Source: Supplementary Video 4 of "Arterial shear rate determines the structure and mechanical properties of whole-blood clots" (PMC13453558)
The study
The authors perfuse recalcified citrated blood from healthy human donors through a microfluidic channel (500 µm wide, 70 µm high), over a glass patch coated with collagen I and tissue factor. They compare clotting at initial wall shear rates of 300, 1000 and 3500/s, then probe clot stiffness by microindentation.

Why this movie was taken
It shows the 300/s condition, the lowest of the three, with brightfield added to view red blood cells (RBCs) alongside the two fluorescent channels. Left: platelets (magenta, DiOC6, which is not strictly platelet-specific). Middle: fibrin (green, Alexa Fluor 647 fibrinogen). Right: brightfield (RBCs). The label calls them maximum projections, over 10 min of flow. The methods give confocal z-stacks of 70 µm in 2 µm steps, every 16 s; the movie's exact frame interval is unsure. No clock is printed. Scale bars 200 µm.

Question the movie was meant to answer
At 300/s, how do the platelet, fibrin and RBC signals change over time, and how do they relate to each other in space?

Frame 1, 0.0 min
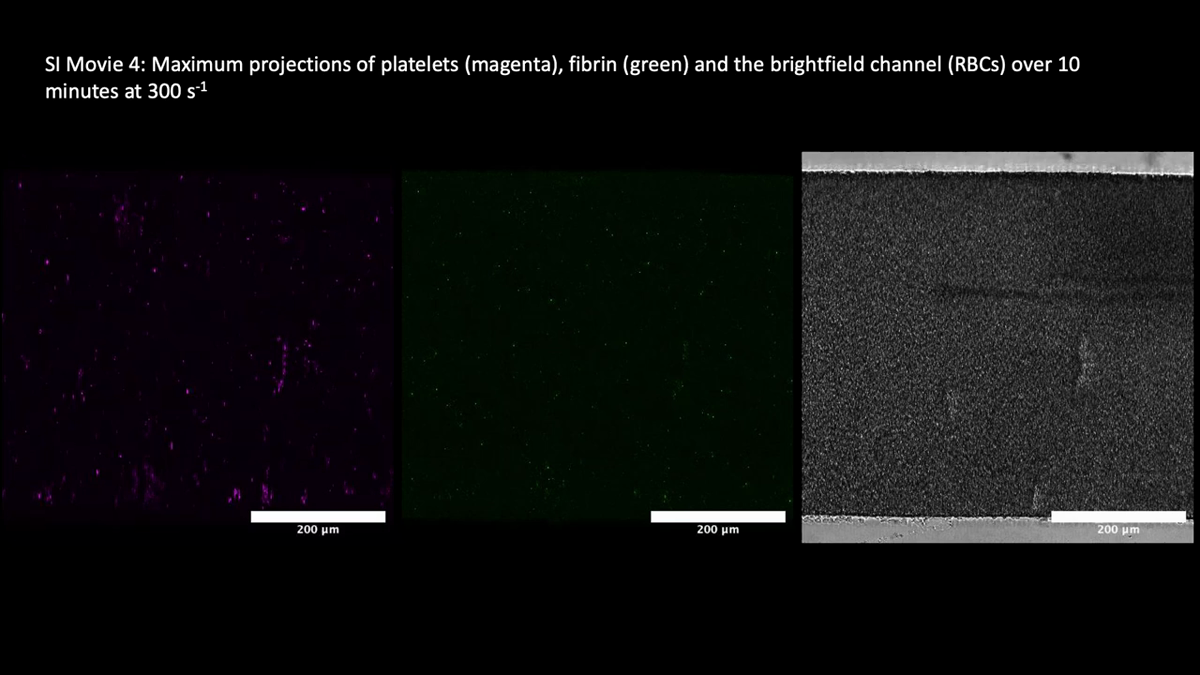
The system is flowing human blood meeting a mimic of an injured vessel wall. Collagen I captures platelets, through von Willebrand factor and GPIb and then through GPVI and integrins, and activates them. Tissue factor with factor VIIa starts coagulation. Recalcification restores the calcium that citrate had removed, so thrombin can form, activate more platelets and cut fibrinogen into fibrin. Flow both delivers cells and factors and washes products away. At 300/s, the gentlest rate tested, thrombin and fibrin monomer should be diluted least, and RBCs could be held in a fibrin mesh. The movie tests whether platelets, fibrin and RBCs build up together or in separate places.

At this point appreciable coagulation has not begun, and it is not yet clear that any platelet has adhered. Platelets (DiOC6, which may also mark leukocytes) appear as scattered spots and a few small clusters, including a short row across the channel and groups near one side wall. Many spots are drawn out across the channel, about one and a half times as long as wide, as cells caught moving during the scan would be, so some are probably in transit. Fibrin(ogen) shows only faint specks and no fibres, so little polymer has formed. RBCs fill the channel as a grain drawn out in the same direction, which fits flowing cells, though one frame cannot prove motion. Two of three lighter brightfield patches match platelet clusters, perhaps where these displace RBCs. A darker area near the other side wall is already present before any clot, so darkness there need not mean retained RBCs.

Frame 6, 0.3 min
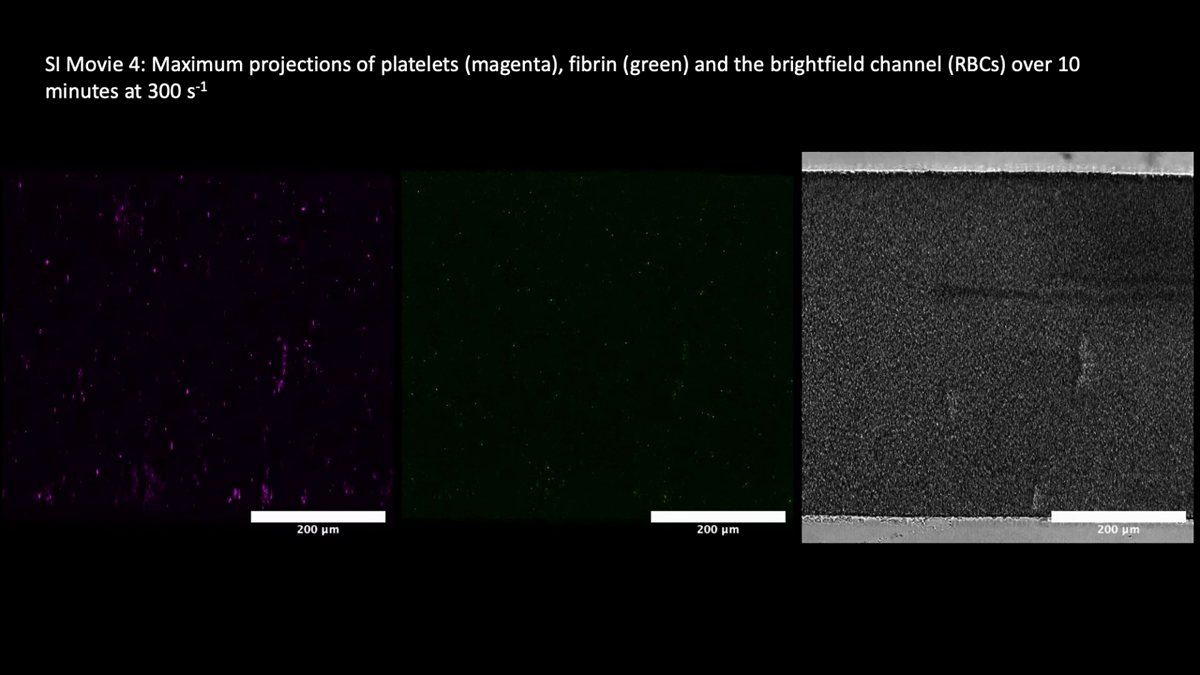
The system shows no visible change over this interval. The same platelets sit in the same places, including the row across the channel and the clusters near the side wall, with no new arrivals or growth. Fibrin(ogen) remains a few specks without fibres.

This stillness probably does not mean that adhesion has paused. At 300/s in a 70 µm channel, blood should average about 3.5 mm/s, so RBCs would cross this field in a fraction of a second and their pattern should be reshuffled between any two acquisitions. Instead the RBC grain looks essentially the same throughout, which suggests one stack is being held on screen rather than a second time point. RBCs halted by stopped flow would be an alternative, but nothing here points to a clot able to trap them. The interval therefore cannot show whether the platelets are firmly attached, or how long thrombin takes to produce visible fibrin.

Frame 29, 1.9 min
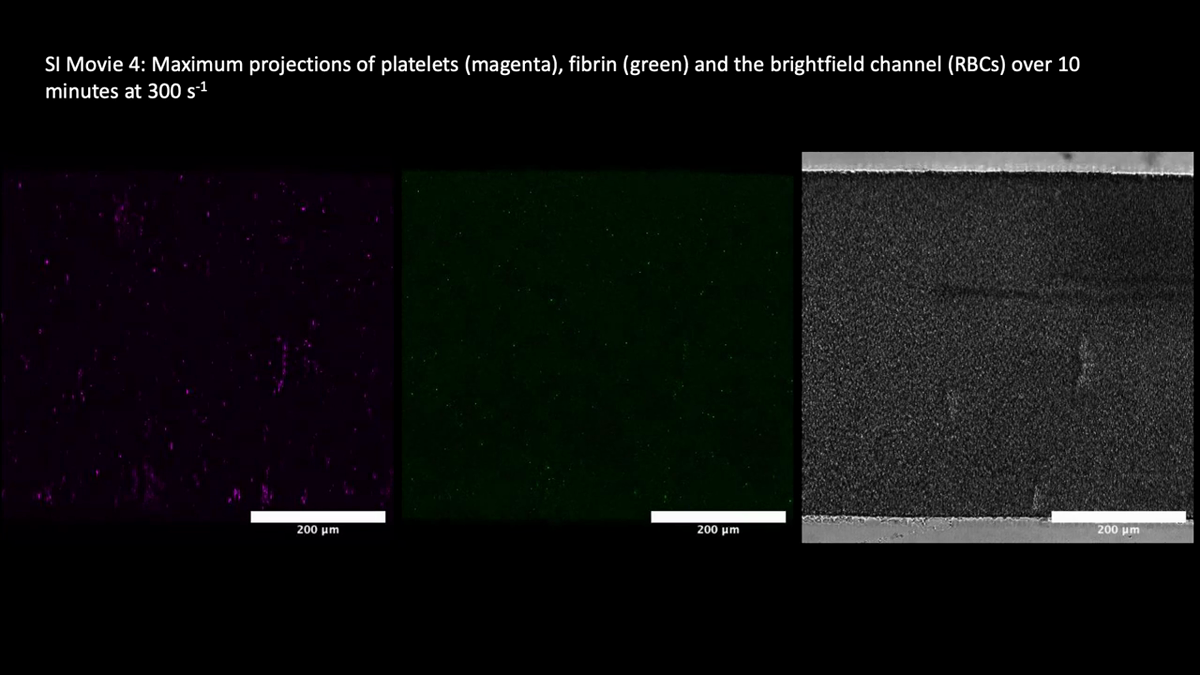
The system again shows no resolvable progress: the first platelets, including the row across the channel and the clusters by the side wall, keep the same positions and sizes, and no new ones join them. Fibrin(ogen) remains as specks with no fibres. Its background is very slightly higher and uniform across the channel, which more likely reflects image encoding than polymer. Fibrin made at the tissue factor surface should appear locally as strands or around platelets.

The RBC grain also keeps its texture and shows no trapped patches, with the same lighter areas, two of them over platelet clusters. This strengthens the earlier suspicion that the opening stack is simply being held on screen, since flowing RBCs should be reshuffled between stacks. The apparent 1.9 min therefore should not be read as a lag before thrombin generation, as evidence that platelet recruitment is slow at 300/s, or as evidence that these platelets are attached.

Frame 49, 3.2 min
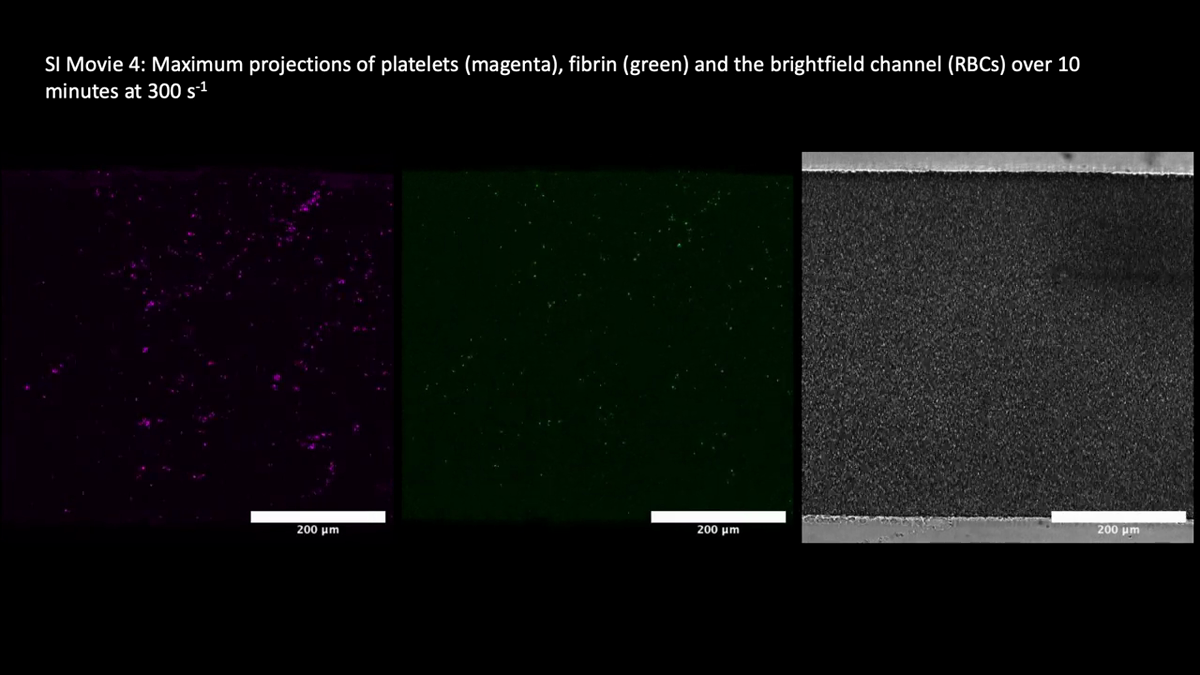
Platelets are now being captured stably and starting to recruit more platelets. The early row and side-wall clusters are gone as soon as the opening stack is replaced, so those cells were probably in transit or only loosely held. A new set of platelets then stays put and multiplies, especially near the opposite wall and as scattered small aggregates across the channel; its spots are round where the first ones were drawn out across the channel. This fits firm adhesion to collagen followed by platelet-to-platelet recruitment through released ADP and thromboxane, though the signalling is not visible here.

Fibrin(ogen) specks become more numerous and brighter, and many lie on or beside platelet aggregates. They may be fibrinogen bound to activated αIIbβ3 or the first fibrin on platelet surfaces; without fibres the label cannot distinguish these.

RBCs still fill the channel evenly, and their grain is completely reshuffled between stacks, as expected for flowing blood. The lighter patches vanish and others appear only briefly, so they were probably passing objects or gaps among RBCs rather than adherent clusters. No RBCs look trapped.

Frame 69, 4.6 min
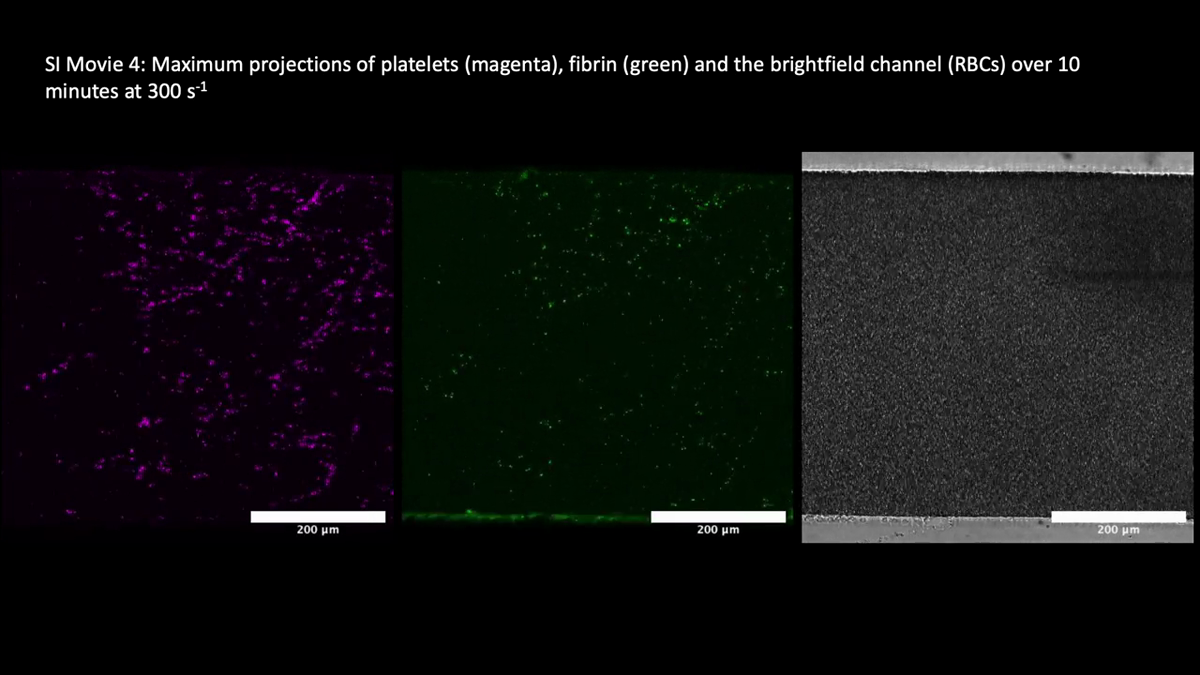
Platelet recruitment is accelerating, and coagulation is probably now becoming visible. Existing aggregates hold their positions and enlarge while new platelets fill the gaps, with the largest gain at the end of the interval. Many line up in oblique rows that persist and thicken, probably along collagen fibres, although recruitment between neighbouring platelets could extend them too. One end of the field stays sparse, perhaps because the coating is thinner or ends there.

Fibrin(ogen) rises later and more abruptly. Its spots brighten among the densest platelets, and a nearly continuous line appears along the opposite side wall, where no matching platelet band is seen. This fits a thrombin threshold being crossed, with fibrin first retained in the slow-flowing corners. Fibrinogen adsorbed to the wall is less likely, since it should build up gradually. The spots could still be platelet-bound fibrinogen, as no clear fibres are resolved.

RBCs remain an even, changing grain with no trapped clusters, so platelets and fibrin(ogen) are accumulating before any visible RBC retention.

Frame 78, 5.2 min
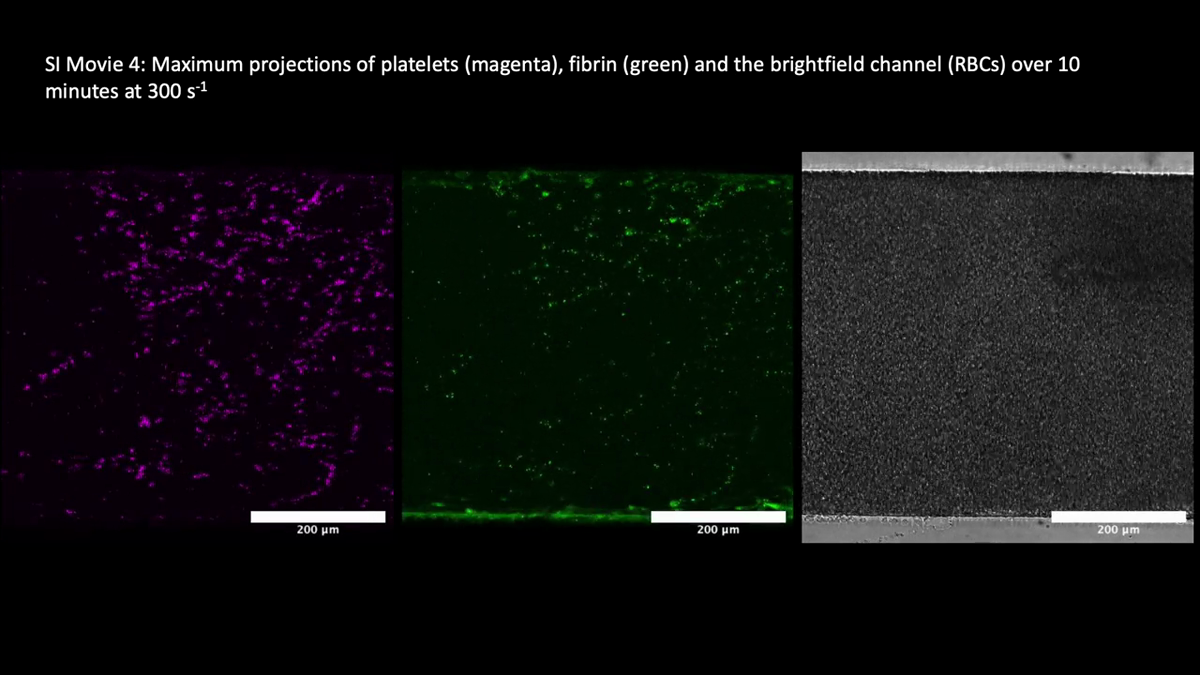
Fibrin deposition is now outpacing platelet recruitment, although platelets are still being captured. Platelets hold their positions while the area they cover grows by about a third, partly by filling in existing rows, including one in the sparse part of the field. Fibrin(ogen) rises proportionally more, in the same single step. Along the platelet-poor side wall, the line thickens into patches and tapered streaks reaching into the channel, and a fainter band appears along the platelet-rich wall. Such local, uneven growth strengthens the case for polymerising fibrin over adsorbed fibrinogen. Slow flow in the corners probably lets thrombin and fibrin monomer accumulate there, without needing a dense platelet layer.

Across the channel, fibrin(ogen) spots brighten most among dense platelets, and some form rows and an arc matching those of the platelets. Activated platelets probably bind fibrinogen and support thrombin generation there, but no network joins the spots.

RBCs still fill the channel and are still flowing: their grain remains drawn out across the channel and is fully reshuffled between stacks, even in the darker patch over part of the platelet-rich region. That patch has been dark since the start and has only gained an irregular edge, so it is not evidence of RBC retention.

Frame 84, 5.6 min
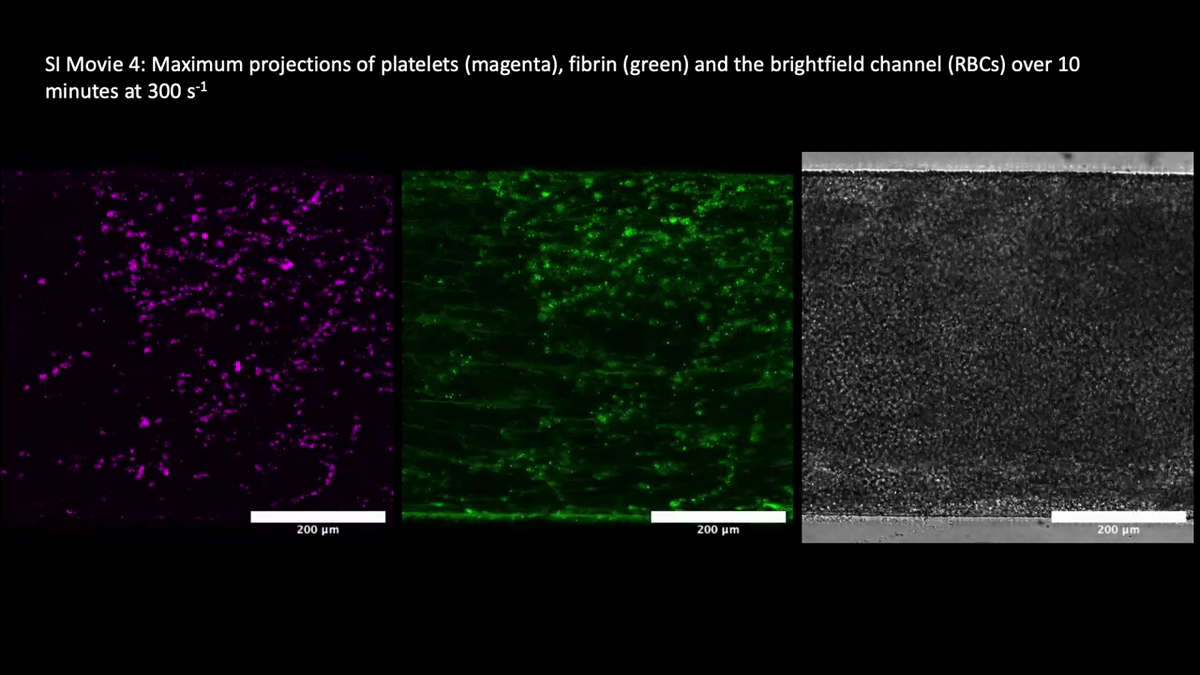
Blood flow through the field has probably slowed abruptly, and coagulation has moved into a propagation burst. The flow change comes first. Until now the RBC grain was drawn out across the channel about 1.5-fold; in the first new stack it becomes coarse and nearly round across the whole width, while fibrin is still confined to the two wall regions and the platelet aggregates. In the same stack one labelled cell or small cluster leaves a row of evenly spaced images along the channel, about 80 µm apart. If these are successive focal planes of a 16 s stack, it moved at roughly 0.2 mm/s, against an initial mean near 3.5 mm/s. The RBCs are not stopped, because their grain is still fully reshuffled by the next stack. Fibrin narrowing the corners, or clot outside the field, could have raised resistance.

Fibrin then fills the mid-channel abruptly, as long fibres parallel to the side walls. Slower flow would wash away less thrombin and monomer, so it may have helped. The burst also fits thrombin feedback: on collagen and tissue factor at 100/s, normal blood shows a secondary fibrin burst that is lost in mild factor VIII deficiency, and its later fibres tend to align with flow (PMC3827262). The fibres settle the earlier doubt about fibrin versus bound fibrinogen, although spots and halos on platelets may include both. They also cross the platelet-sparse end, so dense local platelets are not required.

Platelets gain about another third in covered area with the flow change, then stop increasing as the fibres appear. Brighter RBC bands form along both side walls, and the sharp edge of the dark patch blurs.

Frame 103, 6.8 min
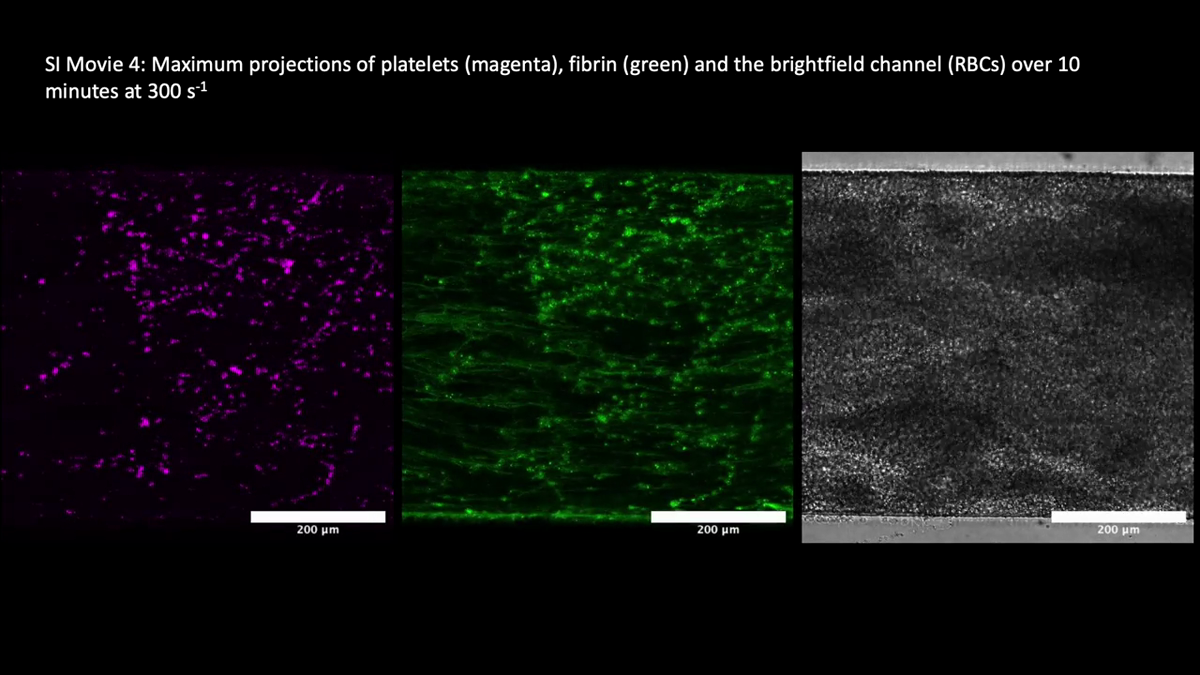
RBCs are starting to be held in the clot, first beside the side walls, and platelet recruitment has stopped. Platelets keep the same aggregates and rows, with a slight loss of brightness and no growth. Fibrin continues to polymerise: its fibres brighten and bundle into a denser, flow-aligned mesh through mid-channel and the platelet-sparse end, and the spots among platelets intensify. Clot growth now seems driven by coagulation rather than by platelet capture.

RBC texture breaks up from an even grain into coarse bands along the side walls and oblique streaks in mid-channel. The streaks keep their places across successive stacks and widen, which free-flowing cells should not do. At the start of the interval no part of the fine grain repeats from one stack to the next; by its end small areas do, mostly beside the walls, so some individual RBCs are probably staying put. In mid-channel the grain still changes almost completely, so cells there are probably still moving, though slowly. Smoother, darker lanes emerge between the bands; these may be remaining flow paths or denser RBC packing.

The bands follow the fibres' general direction but match individual bundles only loosely, and do not follow platelet density. That favours entrapment by fibrin over RBC binding to platelets.

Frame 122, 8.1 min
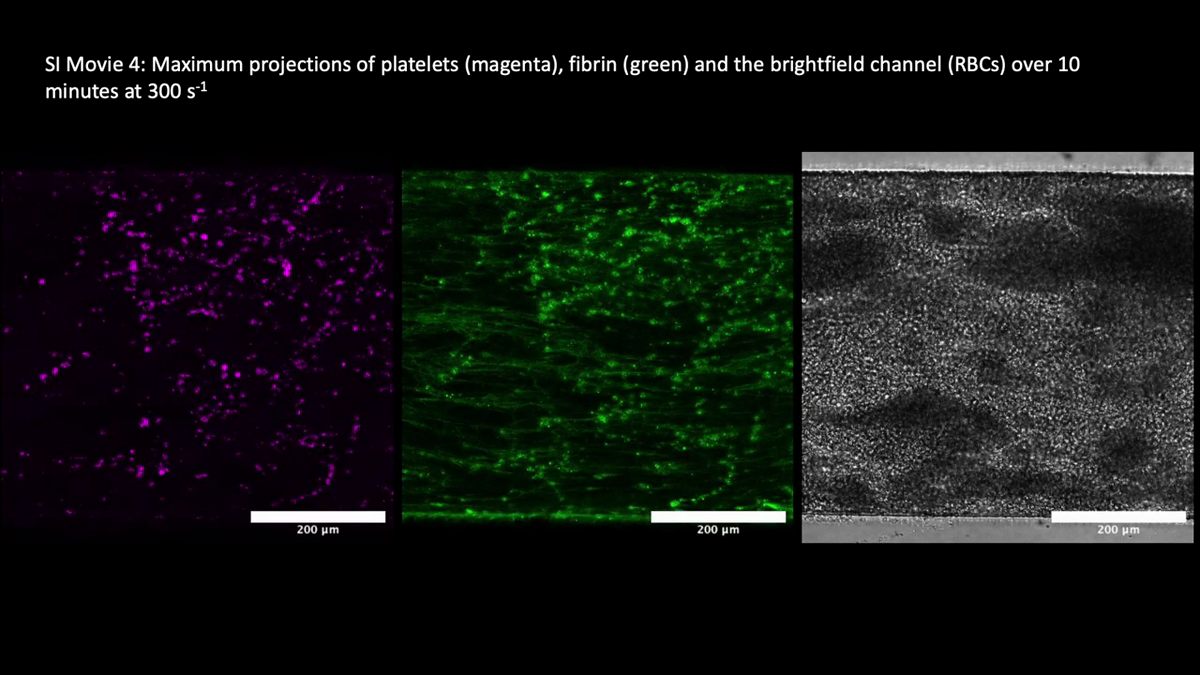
RBC retention is now the main change, and it advances inward from the side walls. The coarse, high-contrast RBC grain spreads from the bands and streaks through mid-channel until it joins them, and its boundaries stay in place while sharpening. The stronger evidence is that the fine grain now repeats, without displacement, from one stack to the next: by the last change it does so over most of the strips beside both walls, but over only a small part of mid-channel. RBCs are therefore probably held along the sides, while mid-channel cells, or a layer of them at some depth, still move or rearrange slowly. Arrest across the whole channel is not shown.

The darker lanes have become fixed, sharply edged islands, some apparently enclosed. Their fine grain repeats more, not less, than the bright grain around them. This argues against my reading of them as open flow paths; denser RBC packing or stronger light absorption is now more likely, although a path could persist at another depth.

Platelets keep the same aggregates but dim slightly, and fibrin retains its layout with slightly crisper fibres. RBC retention therefore follows the fibrin burst. It tracks neither local platelet nor local fibrin density, which is more compatible with a channel-wide mesh and slow flow near the walls than with RBC binding to platelets.

